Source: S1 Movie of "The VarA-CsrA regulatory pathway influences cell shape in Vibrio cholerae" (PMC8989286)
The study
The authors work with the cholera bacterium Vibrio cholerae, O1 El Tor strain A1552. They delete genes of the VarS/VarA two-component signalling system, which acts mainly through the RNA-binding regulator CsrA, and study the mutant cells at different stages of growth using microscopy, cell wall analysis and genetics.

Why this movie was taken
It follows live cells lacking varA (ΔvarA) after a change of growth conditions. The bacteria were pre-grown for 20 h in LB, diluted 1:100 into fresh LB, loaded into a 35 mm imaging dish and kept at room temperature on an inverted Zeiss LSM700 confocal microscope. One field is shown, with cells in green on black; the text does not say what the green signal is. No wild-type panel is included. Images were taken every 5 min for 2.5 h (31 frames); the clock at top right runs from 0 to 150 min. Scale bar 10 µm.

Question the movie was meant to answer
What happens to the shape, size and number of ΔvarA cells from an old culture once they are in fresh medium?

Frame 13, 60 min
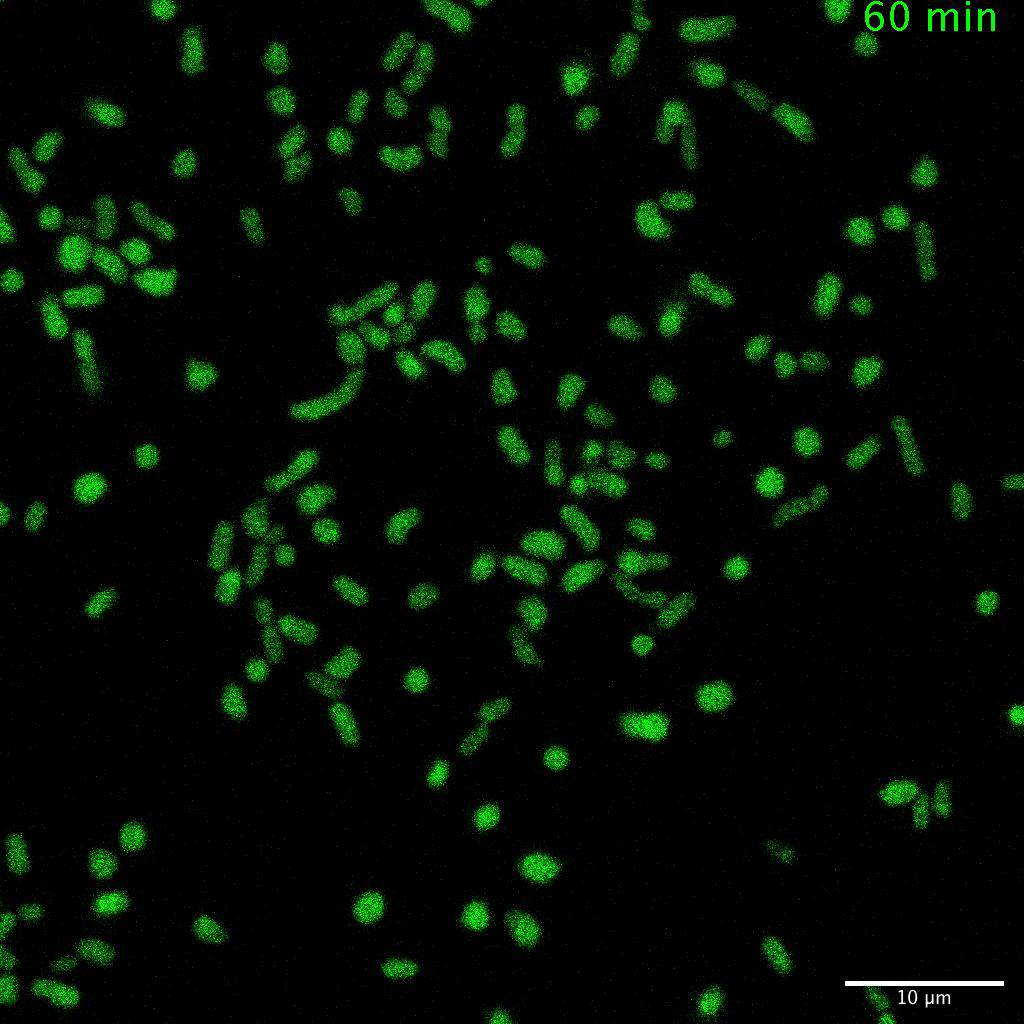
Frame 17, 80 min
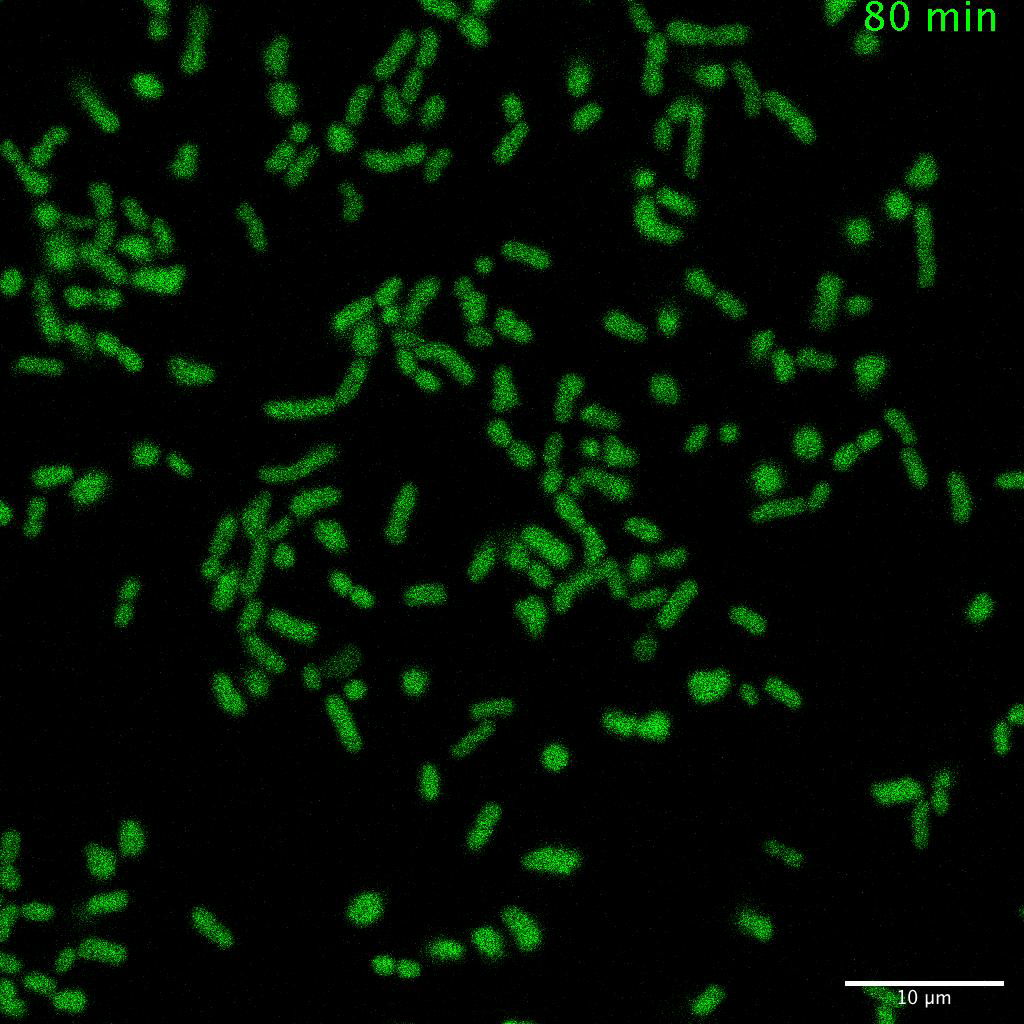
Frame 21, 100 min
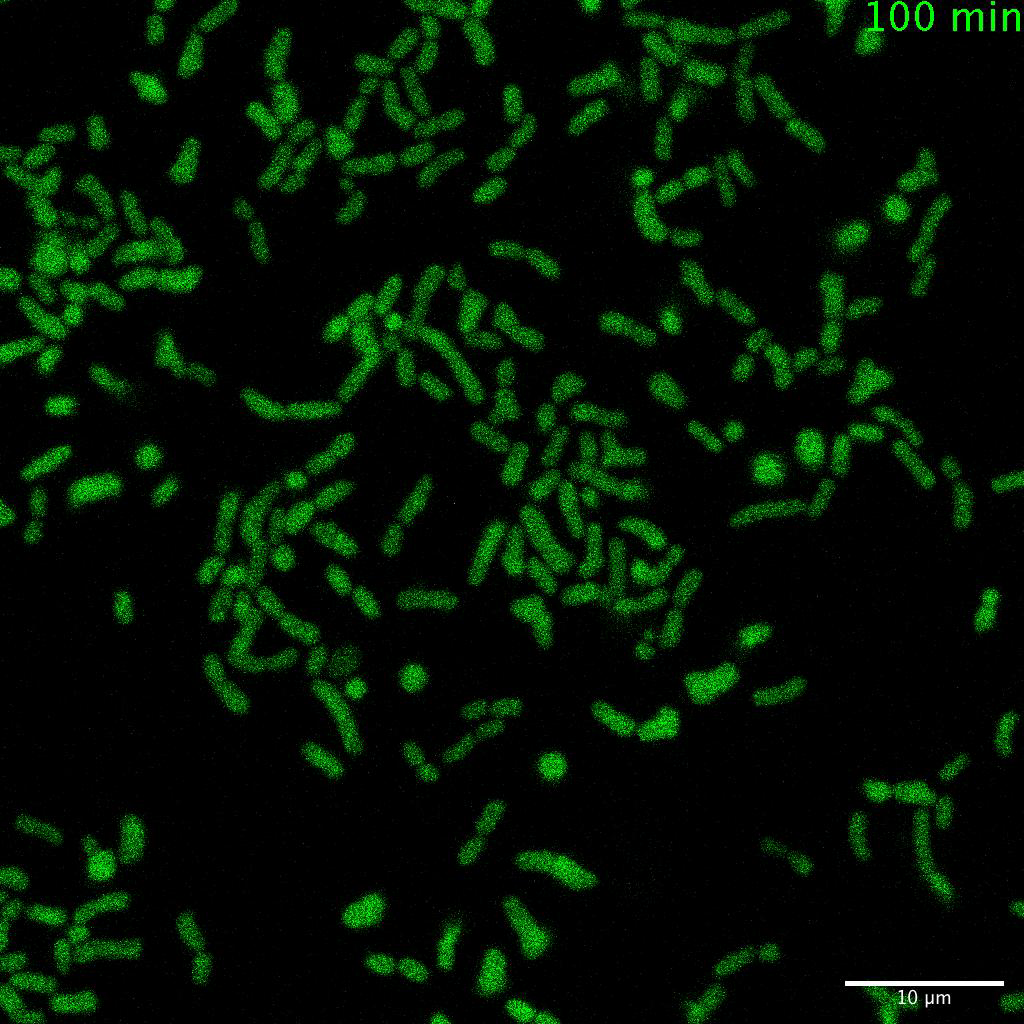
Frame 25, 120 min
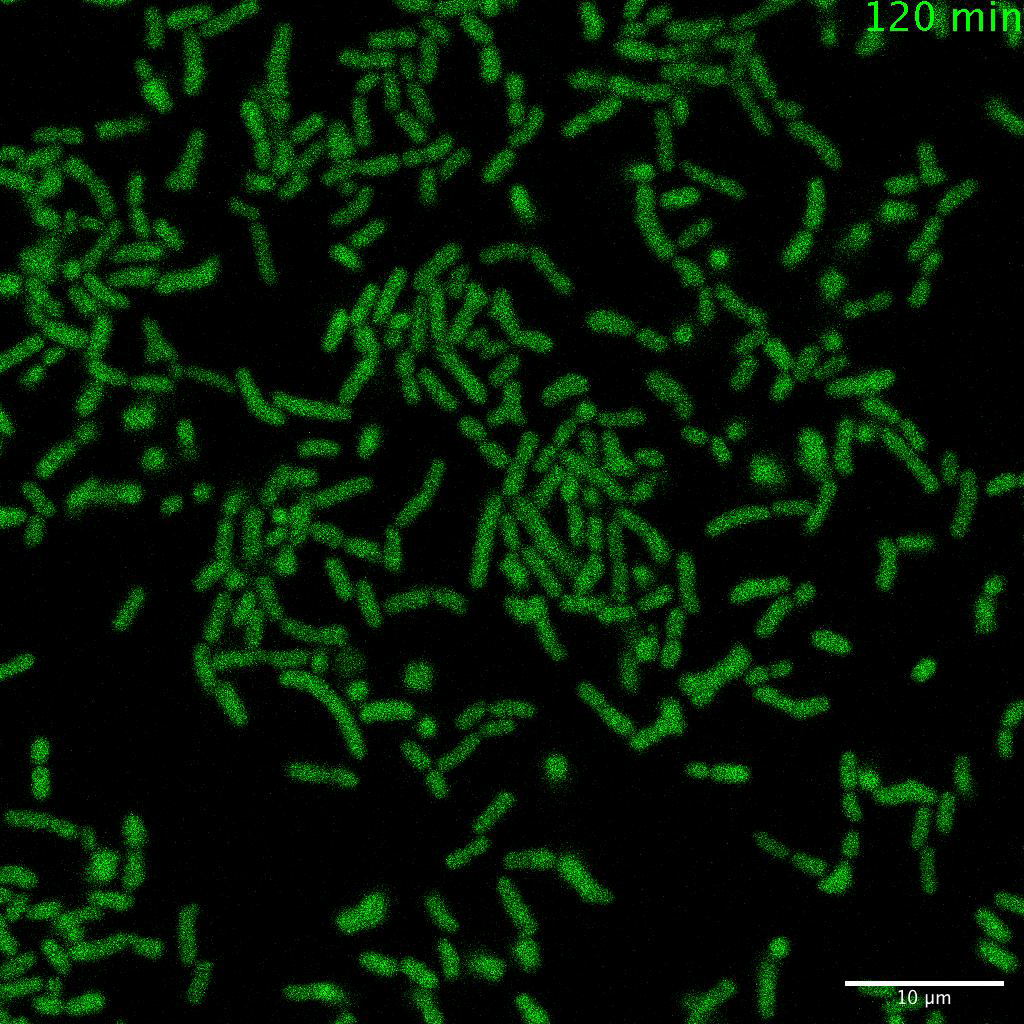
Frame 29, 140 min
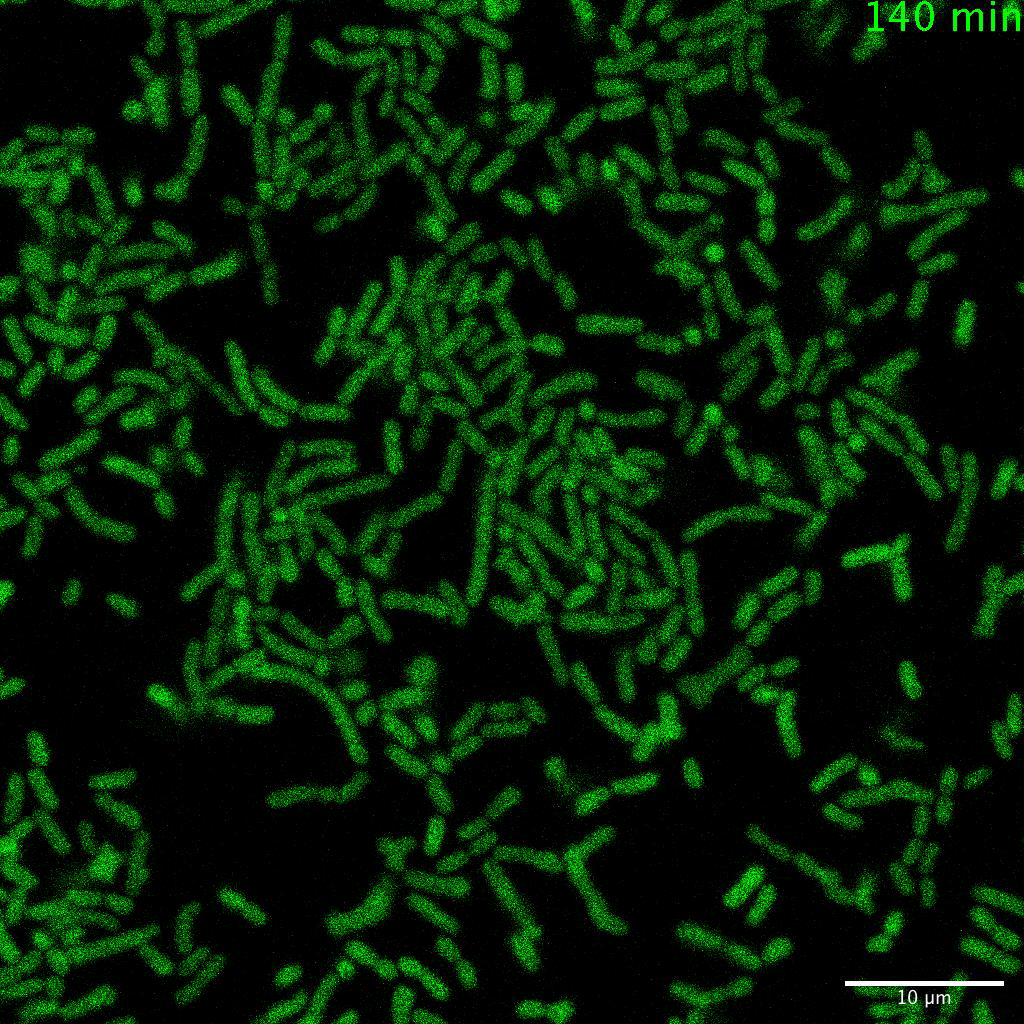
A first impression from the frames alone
A misshapen mother body may release rods one after another while starting new arms. The cell is round at 0 min, heart- or wedge-shaped by about 55 min, and has a slim arm by 85-95 min. The arm becomes a separate slim rod by about 100-105 min. The remaining body then looks three-cornered and appears to extend further narrow arms from 115 to 140 min, before neighbours crowd it. This goes beyond one wide cell splitting into a wide and a slim daughter: the old body may act as a persistent hub that starts rod-width growth at several corners in turn. Inference: old wall is inert and its corners or curvature seed new MreB-guided growth zones. If so, the number of arms, not only dilution of old wall, would set how many normal rods one rounded cell yields. From about 115 min nearby rods touch it, so some arms could be neighbours.

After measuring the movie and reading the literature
Some rounded cholera cells sprout several rods
When round mutant cholera bacteria are given fresh food, most stretch into simple rods, but a few (3 of 52 followed) become three-cornered bodies that grow arms of rod width and pinch off at least two of them one after another.

What cannot be tested comes first: with one cytoplasmic channel, one plane and no wild type, nothing here shows whether old wall is inert, whether MreB acts at the corners, or whether loss of VarA adds anything beyond roundness.

Old ΔvarA cultures consist of swollen round cells, and the paper says they elongate and divide into wild-type-shaped cells in fresh medium. The first reader saw one body releasing rods in turn. That observation holds. The cell is round at 0 min (1.66 x 1.63 µm) and tracks without a gap to 110 min while solidity falls from 0.96 to 0.63. It is wedge-shaped by 40-65 min. Its SE arm is a separate rod by 100-105 min. Its NW corner, with no neighbours, grows into an arm and is separate by 150 min. The arms measure 0.75-0.96 µm, slightly thinner than four ordinary rods (0.94-1.02 µm) and much thinner than the parent. East-side extensions after 140 min are unreadable.

It is a minority route. Among all 52 round cells trackable to 65 min or later, I count by eye 5 with a clear three-cornered or three-armed body and 3 (target, E, F) with at least two releases from one body. Cell A has three arms while isolated, so branching is real there, but only one probable release. Most of the 52 became ordinary or tapered rods, and a few stayed round. Cell A also rolls and looks like a plain rod at 115-120 min, so the counts are minima.

The interpretation is only partly supported. Release in turn is seen in 3 of 52. Starting of arms in turn is suggested in 1 of 52 (E), where a landing neighbour is possible; in the target both corners were present before the first release. The hub narrows in the target (1.65 to 1.4 µm) and not in A, so a fixed inert body is not shown.

The paper's Fig 1B at 1 and 2 h after dilution shows plump rods without branches in the handful of cells displayed, which fits a rare route and argues against a common one.

The kind of event is known. V. cholerae spheroplasts made with L-arabinose regain rod shape through branches of normal diameter that divide into several rods, dependent on MreB/PBP2 (PMC10602287); B. subtilis spheres do so from local bulges. What remains new is that drug-free, stationary-phase ΔvarA round cells sometimes use this route. A z-stack lineage study with membrane dye and pulse-chase wall label, with wild type alongside, would settle arm number and whether old wall marks the sites.

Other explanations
1) Later arms are neighbouring cells. Against: the target's NW arm and A at 95-105 min are free of neighbours. For: the target's east side after 115 min is crowded, and E's third arm first shows as an out-of-focus blur at 120-130 min, so a landing cell is possible. About 15% overall, higher (about 35%) for E's third arm alone. 2) Repeated asymmetric division of a wide, tapered cell without true branching. Fits most of the 52 and much of D, and could fit the target if its V-shape is a bent wide cell; does not fit A with three arms at once. About 15%. 3) Focus or rolling. A looks like a straight rod at 115-120 min and branched again at 125 min: rolling hides arms, so counts are minima, but it also means lineage across those frames is less certain. 4) Inert-wall corner seeding versus curvature sensing or random bulges: not separable here; B. subtilis rods start at small outward bulges. The percentages for 1 and 2 overlap, as they may both hold in different cells.

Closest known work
Nearest, opened: PMC10602287 (2023). L-arabinose-induced V. cholerae spheroplasts form bulges that elongate into branches of normal rod diameter and divide into rods; each gives several rods; MreB/PBP2 needed, HubP not; how branch sites arise is unknown. Same: species, branches of about rod width, several rods per body. Different: here no inducer, cells rounded in stationary phase for lack of varA, no periplasmic bulge reported (S6 Fig), and only 3-5 of 52 cells. PMC5854468 (opened in passages): B. subtilis rods emerge from local bulges of spheres with oriented MreB. PMC4401780 (opened in passages): V. cholerae spheres after beta-lactams; returned passages gave no recovery shapes. Billings 2014, PMC4459576 (not available): cited by PMC10602287 for branching in E. coli. PMC6463199 (abstract only): E. coli giant protoplasts regain rods. Left as new: the occurrence of this route, and its low frequency, in ΔvarA stationary-phase round cells.

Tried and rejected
Automatic three-fold shape score on 52 cells: responds to A (0.22) but its top score (0.32) is an artefact of merging and masking by the scale bar, and bent rods score too, so it was replaced by the by-eye census of a check. My earlier 'about 6-8' armed cells was narrowed to 5 of 52. Hub width as proof of inert wall: contradictory between target and A. Counting the target's arms after 140 min: dropped, neighbours touch. My earlier statement that no figure shows recovery time points was wrong (Fig 1B).

